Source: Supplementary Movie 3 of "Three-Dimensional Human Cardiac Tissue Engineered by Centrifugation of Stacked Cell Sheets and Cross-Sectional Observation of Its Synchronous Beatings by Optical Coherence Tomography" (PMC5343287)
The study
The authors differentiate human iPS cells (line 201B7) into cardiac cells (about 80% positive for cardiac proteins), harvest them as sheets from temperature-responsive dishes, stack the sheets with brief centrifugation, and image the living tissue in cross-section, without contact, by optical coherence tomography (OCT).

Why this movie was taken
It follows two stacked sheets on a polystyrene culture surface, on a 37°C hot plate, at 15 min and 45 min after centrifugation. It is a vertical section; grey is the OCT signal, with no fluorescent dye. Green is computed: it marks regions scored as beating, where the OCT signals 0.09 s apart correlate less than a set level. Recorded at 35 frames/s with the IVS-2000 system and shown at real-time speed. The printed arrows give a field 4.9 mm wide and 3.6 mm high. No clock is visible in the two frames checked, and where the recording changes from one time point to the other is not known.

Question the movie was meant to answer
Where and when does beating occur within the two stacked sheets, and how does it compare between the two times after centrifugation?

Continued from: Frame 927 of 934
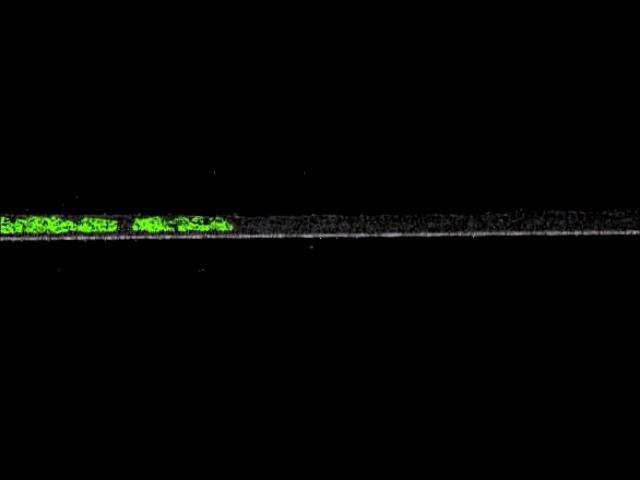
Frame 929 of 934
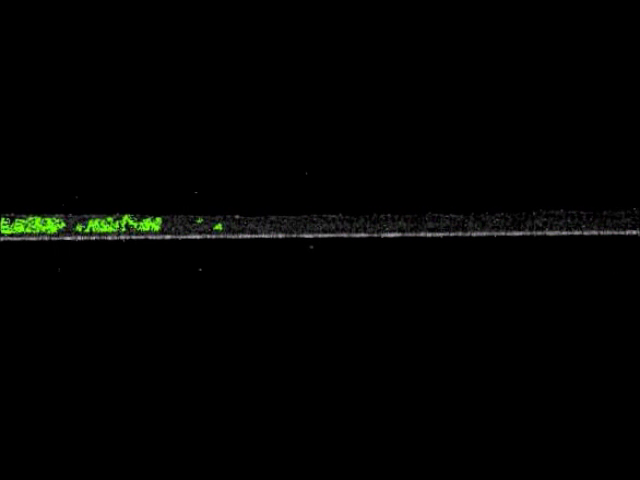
The ninth beat is ending, with both sheets coming to rest from the starting end toward the far end. Cardiomyocytes along another 0.5 mm or so fall still, probably as calcium is cleared and actomyosin relaxes, leaving only about 1.2 mm of tissue moving. Spread over the 0.09 s comparison, this retreat would be roughly 0.6 cm/s, close to the front's speed, so the step probably comes from the score rather than from abrupt relaxation. The recording stops here on a held image, so the end of this beat is not shown.

Two small patches outlast their neighbours, one at upper depth and one lower, so neither sheet is clearly the last to relax. The still gap shifts about 0.4 mm the same way, again travelling with the beat rather than marking fixed inactive cells. The tissue behind stays quiet, as expected before the next pacemaker discharge is due.

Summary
Two human iPS-derived cardiac sheets lie stacked on plastic. Pacemaker-like cells probably start each beat, gap junctions carry it between cells, and calcium-driven shortening and relaxation produce the scored motion. Times here are movie time.

From about 6 to 12 s the labelled picture is a held image and reports no rhythm. The live "before synchronization" recording starts at about 12 s. Four beats of the lower half of the band begin at about 12.3, 14.3, 15.6 and 16.7 s, all from the same end, crossing at roughly 2–3 cm/s. Two come alone. The other two are accompanied by a slower wave at middle to upper depth, at about 1–1.6 cm/s: almost together with the lower cells at 14.3 s, and about 0.25 s behind them at 17.0 s. Both depths then rest from 17.7 to at least 19.2 s.

By 19.4 s the "after synchronization" recording had begun, presumably at 45 minutes. Through about 26.5 s, nine waves entered from the opposite end at roughly 0.7 cm/s, about 0.86 s apart at first and 0.80 s later (70, then 75 beats per minute). Each involved most of the depth, with no consistent lag between levels. New gap junctions between sheets probably let one pacemaker region lead both, although the movie shows motion, not current or junctions.

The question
The movie answers this largely, for motion. Before synchronization, the lower half beats at irregular intervals of 2.0, 1.3 and 1.1 s, sometimes alone (frames 429–447 and 545–563), while broad upper motion occurs only with the beats at 499–521 and 594–619, about 2.7 s apart and with a different delay each time. Afterwards, frames 679–929 show regular waves moving from one end to the other through both levels together. The difference in regularity and depth agreement is clear.

The lone lower beats show that the upper motion is not simply relaxation of the same beat. They do not separate fully independent rhythms from weak coupling in which only some lower beats excite the upper sheet: upper motion never occurs without a lower beat shortly before or with it. Assigning beats to each sheet is less secure, because no seam is visible and one layer may pull the other. The 15- and 45-minute identities are inferred from the labels, and the transition itself is not shown.

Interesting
First, all beats before synchronization were led from one end and all later waves from the other. The dominant pacemaker may have changed when the sheets coupled. The direction is certain, the explanation is not, because the section may have moved; calcium mapping of a registered area through coupling would test it.

Second, before synchronization the two depths appear to conduct differently, and the later common wave, at about 0.7 cm/s, is slower than either. Sparse coupling, or the electrical load of one sheet on the other, might slow conduction. I am confident of the slow repeated motion, less so of the comparison: an early front oblique to the section would look faster, and the score updates in jumps. En face voltage mapping at controlled pacing rates, with a gap-junction modulator, would test it.

Third, a still gap trails each synchronised front by about 0.11–0.14 s, probably the pause between shortening and relaxation at both depths. A similar two-part motion appears in this paper's single-sheet movie, so the gap probably belongs to each beat rather than to stacking. Confidence is moderate, since thresholding could contribute. Displacement-based OCT with simultaneous calcium imaging, then a myosin inhibitor, would separate contraction, relaxation and excitation.

